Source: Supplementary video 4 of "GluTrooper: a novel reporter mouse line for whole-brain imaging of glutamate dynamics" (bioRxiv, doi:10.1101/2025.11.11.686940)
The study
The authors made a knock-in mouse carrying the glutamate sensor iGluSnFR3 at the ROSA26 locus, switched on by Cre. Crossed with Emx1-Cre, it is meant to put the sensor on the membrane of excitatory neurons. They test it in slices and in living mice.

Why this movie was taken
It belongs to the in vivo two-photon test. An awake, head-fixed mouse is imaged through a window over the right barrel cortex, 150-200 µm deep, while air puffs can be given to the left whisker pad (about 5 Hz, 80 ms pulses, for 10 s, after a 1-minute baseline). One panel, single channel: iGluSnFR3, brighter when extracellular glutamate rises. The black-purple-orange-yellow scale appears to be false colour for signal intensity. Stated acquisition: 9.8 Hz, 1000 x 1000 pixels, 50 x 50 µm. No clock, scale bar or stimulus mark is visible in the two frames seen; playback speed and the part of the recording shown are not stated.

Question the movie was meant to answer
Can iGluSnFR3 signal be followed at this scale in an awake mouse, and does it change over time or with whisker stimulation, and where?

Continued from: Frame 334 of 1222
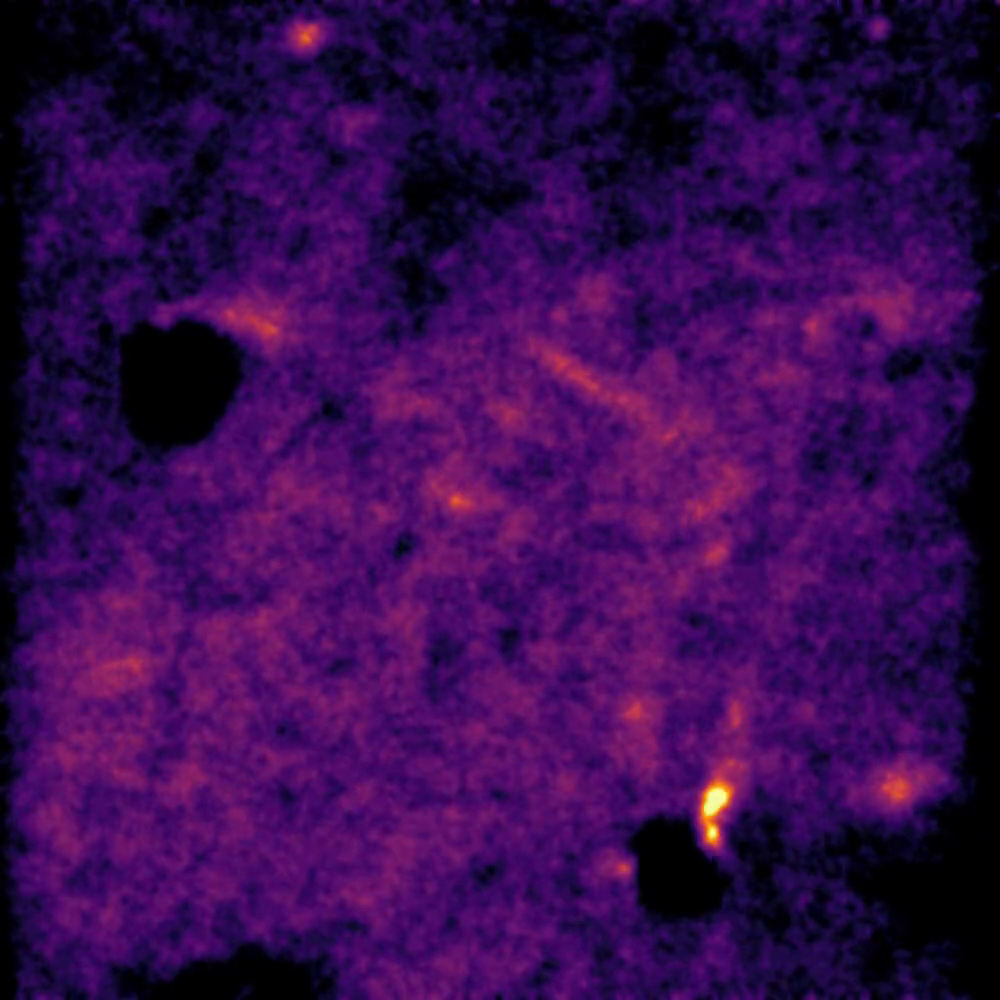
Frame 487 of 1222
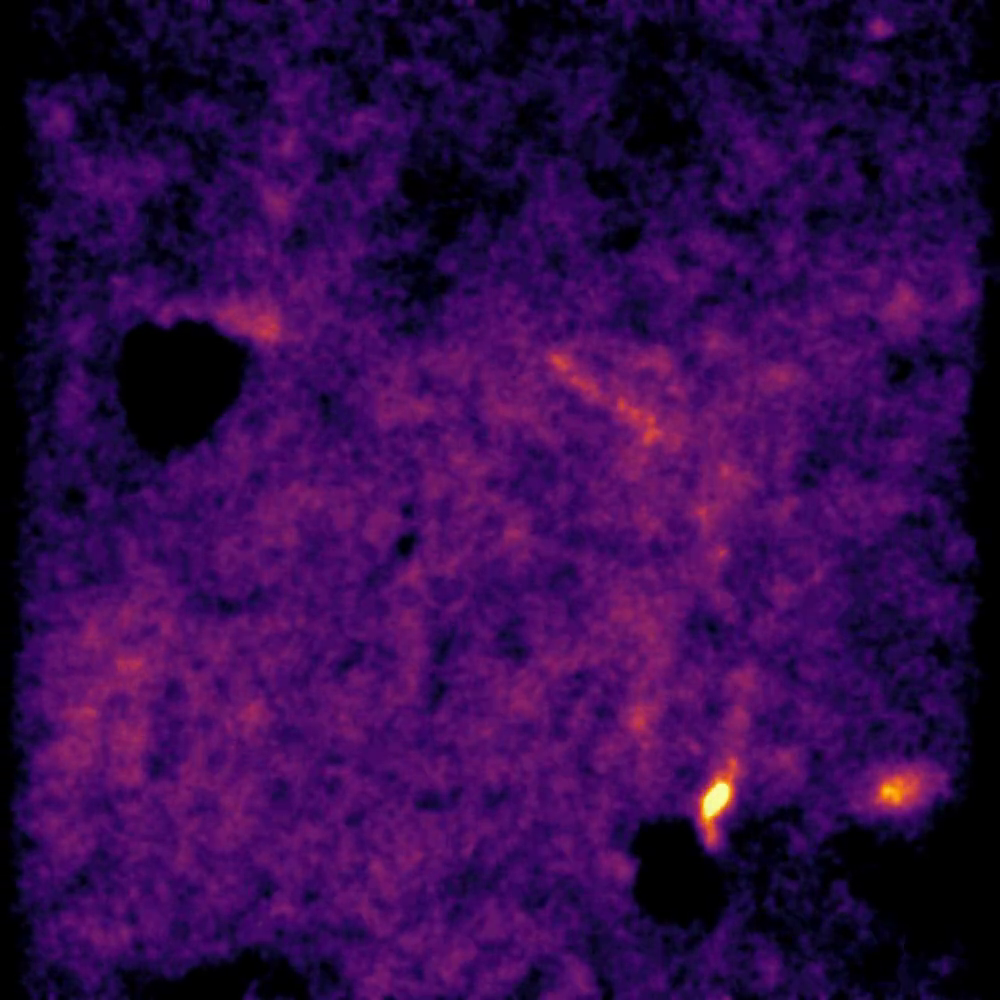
The cortex probably keeps a scattered level of spontaneous glutamate release, led by one recurrent site. Over about 15.6 s (if no frames were skipped), the spot above the lower void flares four times, each for about 1.5-3 s, and sinks to a low level between flares. Nothing else nearby follows it, and the voids change size only slowly, so repeated release is more plausible than focal movement, although small depth shifts remain possible.

The mid-neuropil spot, the one in the dim tissue beyond the upper void and a third beside the lower void all fade within about 2.6 s. With averaged frames this closeness in time says little about a common cause. A spot at the neuropil edge and, about 5 s later, another well to the side of the lower void brighten and then fade while their neighbours barely change, which fits local release.

The patch to the right of the lower void brightens steadily throughout, the voids enlarge by several per cent, and the oblique process shifts its brightness toward the end nearer the lower void. These slow changes suit gradual drift in depth.

The neuropil varies by only about 3% around its mean. If the movie starts with the recording, this is still baseline, about 10 s before any puffs.

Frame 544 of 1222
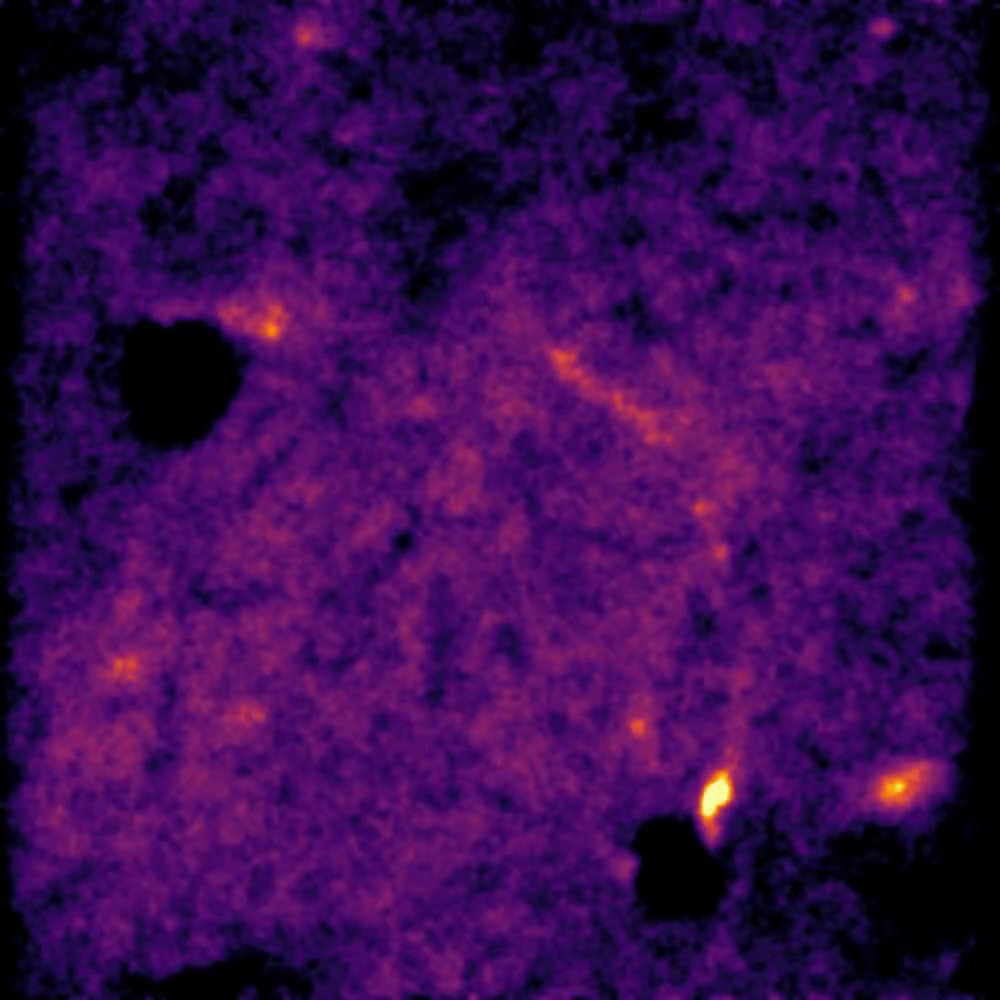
Scattered sites probably release glutamate again, with a small slip in optical section mixed in. Over about 5.8 s (if no frames were skipped), the neuropil brightens by about 7% in two small steps. During the first, the spot above the lower void and a broader patch of neuropil between the upper void and the oblique process brighten, then fade, as modest shared release could do. The upper void also loses its point and rounds off within roughly the first 3 s, so structures passing through focus may contribute, though its size hardly changes.

After the void's outline steadies, a spot in the dim tissue near the neuropil edge beyond it appears within about a second, peaks and has started to fade by the end. It is at the place that flared and faded before, which makes it a good candidate for recurrent release. The patch on the void's rim also sharpens to a bright point and two small spots near the oblique process become distinct, so a further submicrometre shift is not excluded.

The tapering process and the patch beyond it stay bright, again suiting dense sensor or autofluorescence. If the recording starts with the movie, puffs are still about 4-5 s away.

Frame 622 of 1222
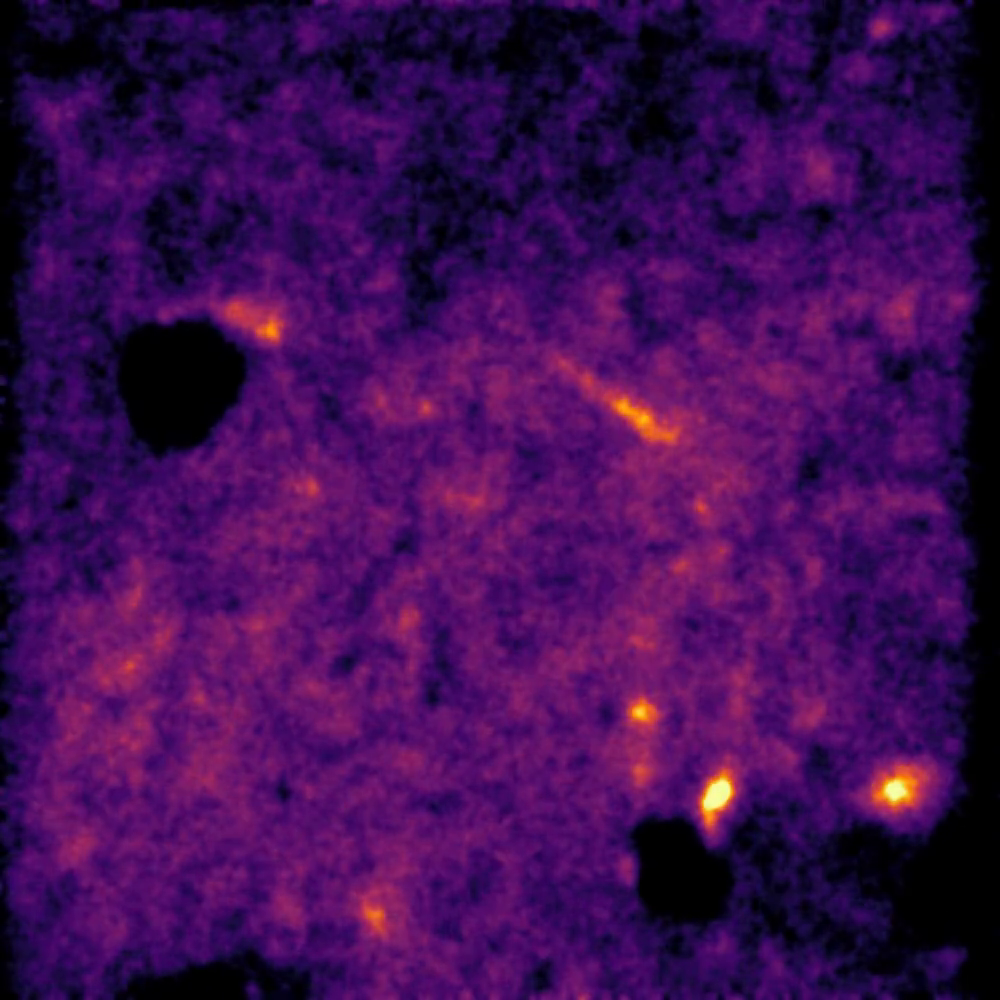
The cortex may now be receiving whisker input: if the movie starts with the recording and no frames were skipped, puffs begin near frame 589, about 3.4 s before this frame. From about that point the whole neuropil brightens by about 12%, in every part of the field, and more sites light up. The spot above the lower void strengthens again, a new spot in the neuropil well to its side appears within about 2 s, a mid-neuropil spot flares, and the oblique process brightens along the half nearer the lower void. Sensory-driven glutamate release at scattered synapses, with a summed rise between them, could do this.

Other evidence argues for caution. No mark confirms the stimulus. Two field-wide rises of about 11% occurred earlier, well before any expected puff, so this one could be spontaneous. The spot above the lower void had already flared and faded just before the expected onset. The tissue also starts to slip sideways, by about half a micrometre, as the upper void becomes pointed and then rounds off; a startle or whisking could cause that and change the optical section. The edge spot I favoured as release is gone within about 1.5 s, as expected of a brief event.

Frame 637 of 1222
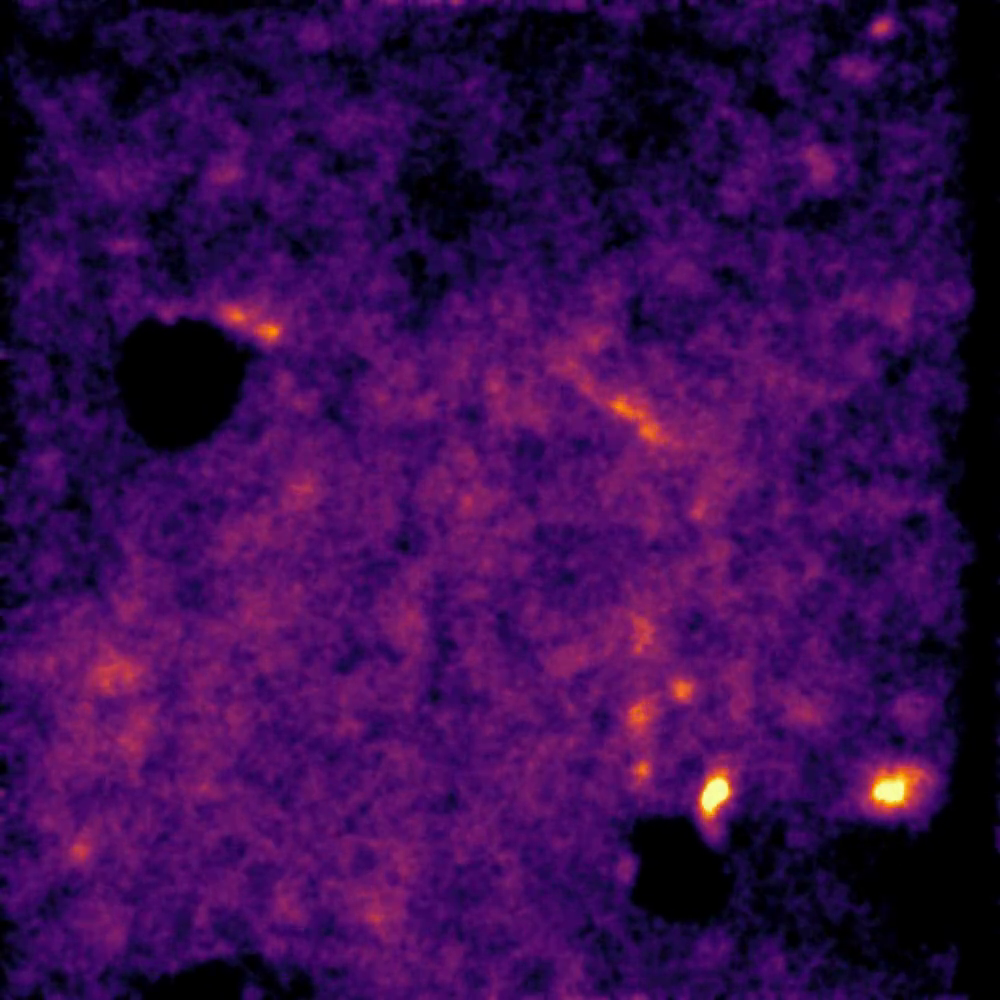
The neuropil rise fades while more scattered sites are lit than at any time since the opening seconds, as could happen if a whisker response passes from a summed rise to sparser local release. If the expected timing holds, this 1.5 s falls about 3.4-4.9 s into the puffs. The neuropil loses about 6% of its signal, yet some 20-25 separate sites stand out above their usual level, against about four at most times, and very few are dimmer than usual. Three spots now line up above the lower void, 3-4 µm apart, perhaps boutons along one axon or spines on one dendrite.

The middle one, the familiar spot, dims as its neighbour to the side, about 2.5 µm away, emerges within about a second. This repeats the earlier alternation and again suggests two separate structures. The spot well to the side of the lower void fades to a faint remnant.

Movement is the main rival. The tissue slips sideways by a further half micrometre or more, the largest displacement so far, while the patch on the upper void's rim resolves into two points and the oblique process becomes more kinked. A new depth could bring other puncta into view. A 5 Hz drive would not be resolved if frames are averaged.

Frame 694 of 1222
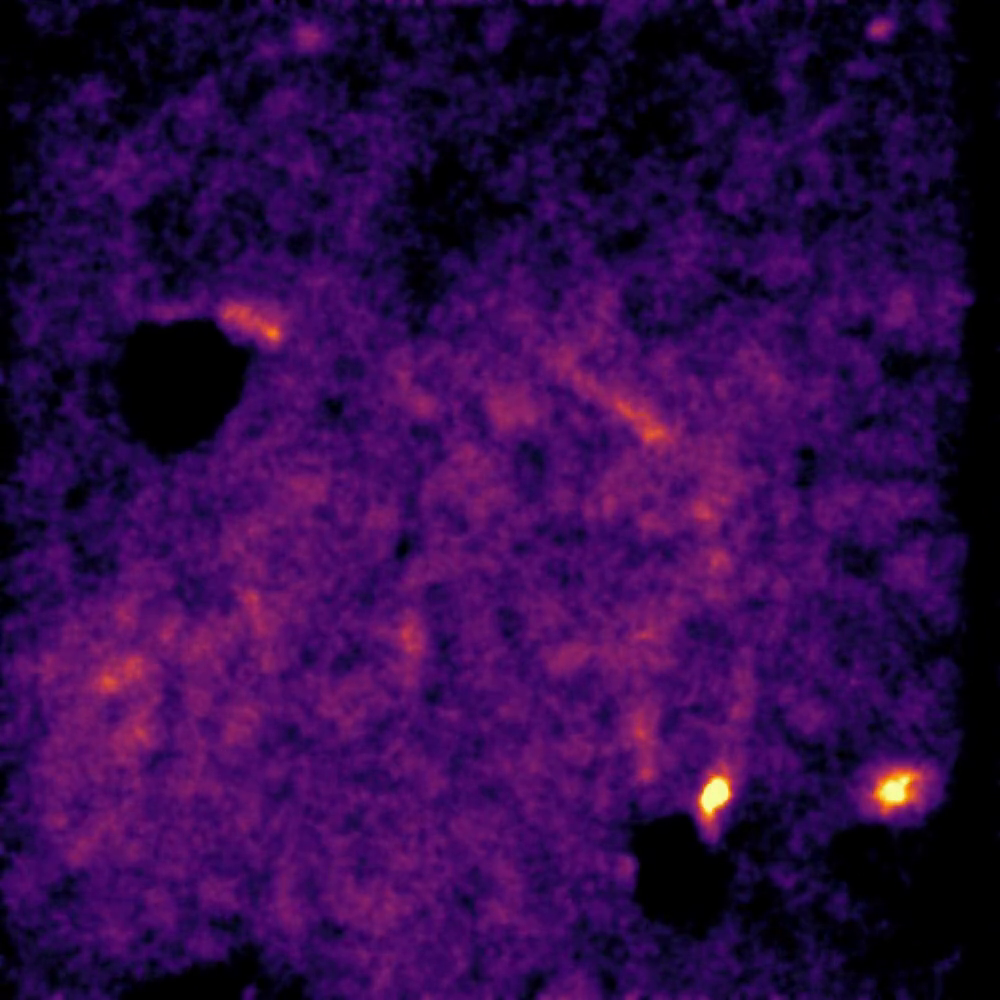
Scattered sites stay unusually active through the rest of the expected puffs, while tissue movement makes their cause uncertain. If the expected timing holds, this 5.8 s covers the second half of the puffs and ends less than a second after them. About three times as many sites as usual stay brighter than their own average, which fits ongoing whisker-driven release but also a different optical section.

The neighbour of the spot above the lower void fades within about a second as that spot brightens. The spot then dims while another, about 1 µm closer to the void, brightens in its place; both weaken to a faint streak by the end, leaving a column of spots that is probably one beaded axon or a spiny dendrite. A mid-neuropil spot rises over about 2 s and is still above half its peak at the end, so it outlasts a brief flash.

The tissue reaches its largest sideways displacement, about 1 µm, in the first 2 s and partly returns. The dim tissue loses about a fifth of its signal then and does not recover, more likely from movement than glutamate. The main neuropil holds level until about the expected end of the puffs, then falls by about 4%. That timing is suggestive, but falls of this size also occur without puffs.

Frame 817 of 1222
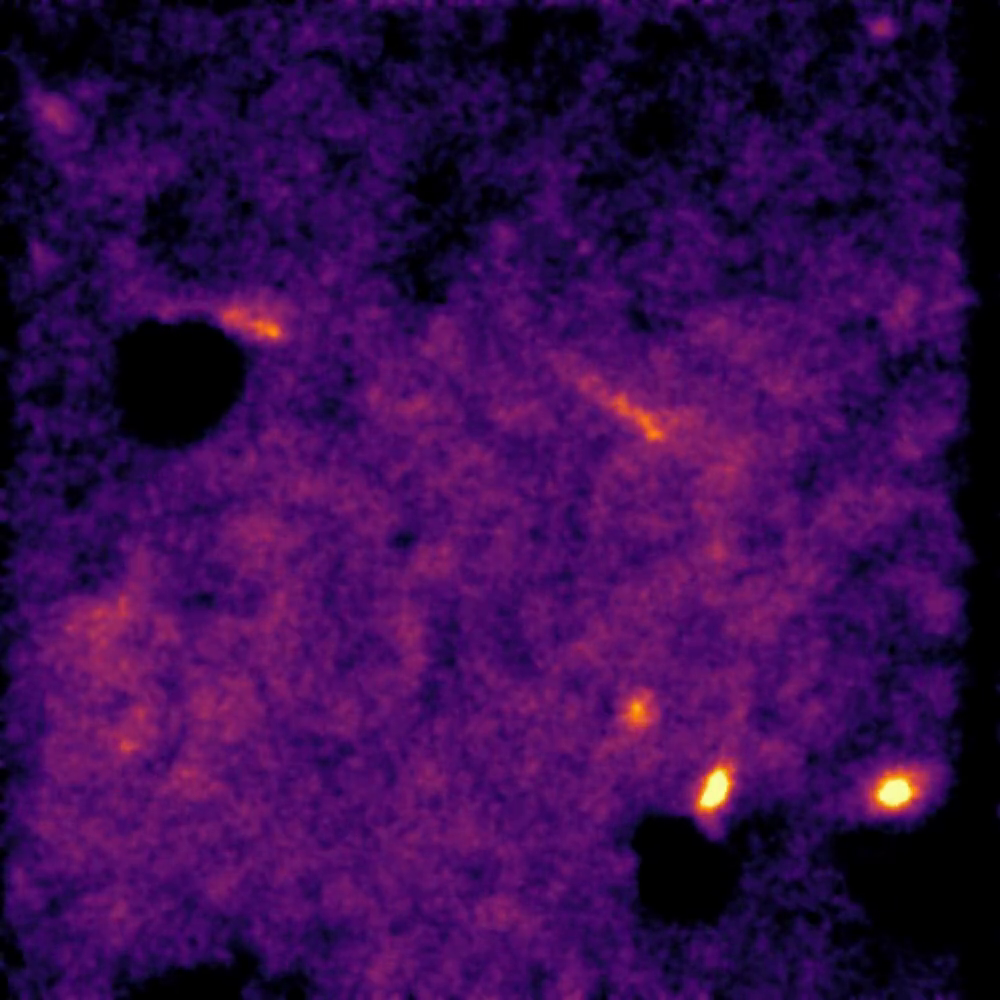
Scattered sites probably keep releasing glutamate on their own after the expected end of the puffs, but fewer of them than during it, with small focal movements still mixed in. This 12.6 s (if no frames were skipped) covers roughly the first 13 s after the expected end. The spot above the lower void recovers within about 2 s, brightens to about 4 s, dims by about 6 s, brightens again by 8 s, dims and returns. The site therefore fluctuates without puffs. It is both bright and dim while the upper void is fairly rounded, so focus alone explains it poorly, though submicrometre shifts could still contribute.

The upper void alternates between blunter and more pointed outlines, and the tissue drifts slowly back sideways. Meanwhile, a spot at the neuropil edge beyond the void fades by about 6 s, and another nearer the corner appears, vanishes and returns. Their separate timing allows independent release, but focal movement remains possible.

The neuropil first dips by about 3% over 3-4 s, then brightens by 8-9% in two humps between about 5 and 8 s, sinks, and is rising steeply at the end. Shared spontaneous activity probably drives such swings, so the small fall after the expected puffs is not distinctive. The tapering process stays bright.

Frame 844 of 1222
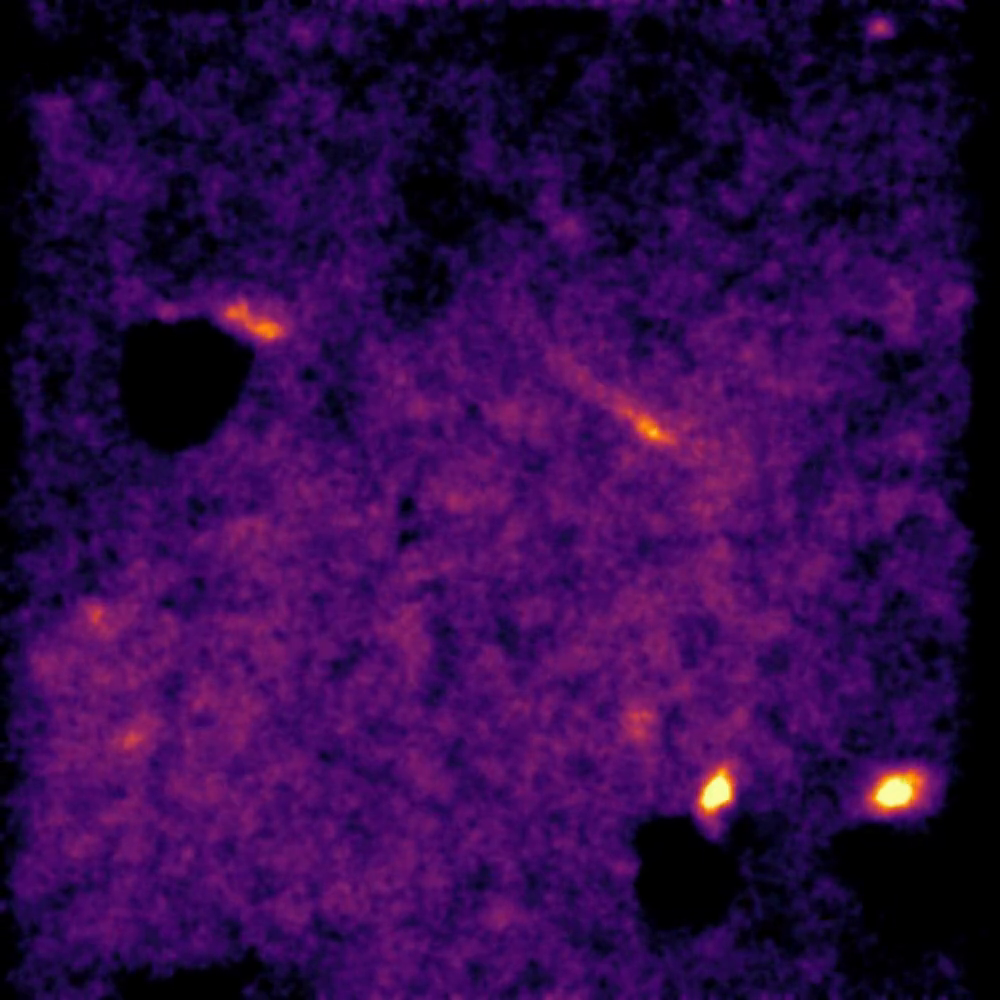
A burst of shared activity probably peaks and ends here, with one site at the neuropil edge, about 12 µm from the upper void, releasing glutamate most strongly. Over about 2.8 s (if no frames were skipped, roughly 13-16 s after the expected end of the puffs), the whole neuropil reaches a peak within about 0.3 s, completing a rise of about 10%, then loses about 8%. This happens well clear of any expected puff, so rises of this size occur spontaneously.

At the edge site, a diffuse patch condenses into a compact, very bright spot within about a second, then fades to a faint remnant over the remaining 1.5 s. A spot nearer the corner brightens with it. The upper void becomes more pointed during the rise but keeps its size, so a change in focus may sharpen the spot but does not easily explain its strength. If frames are averaged over about 2 s, this rise and fall could come from a much shorter burst.

The spot above the lower void dims within about a second, and its neighbour 2.5 µm away then brightens, the same alternation as before. The tapering process stays bright.

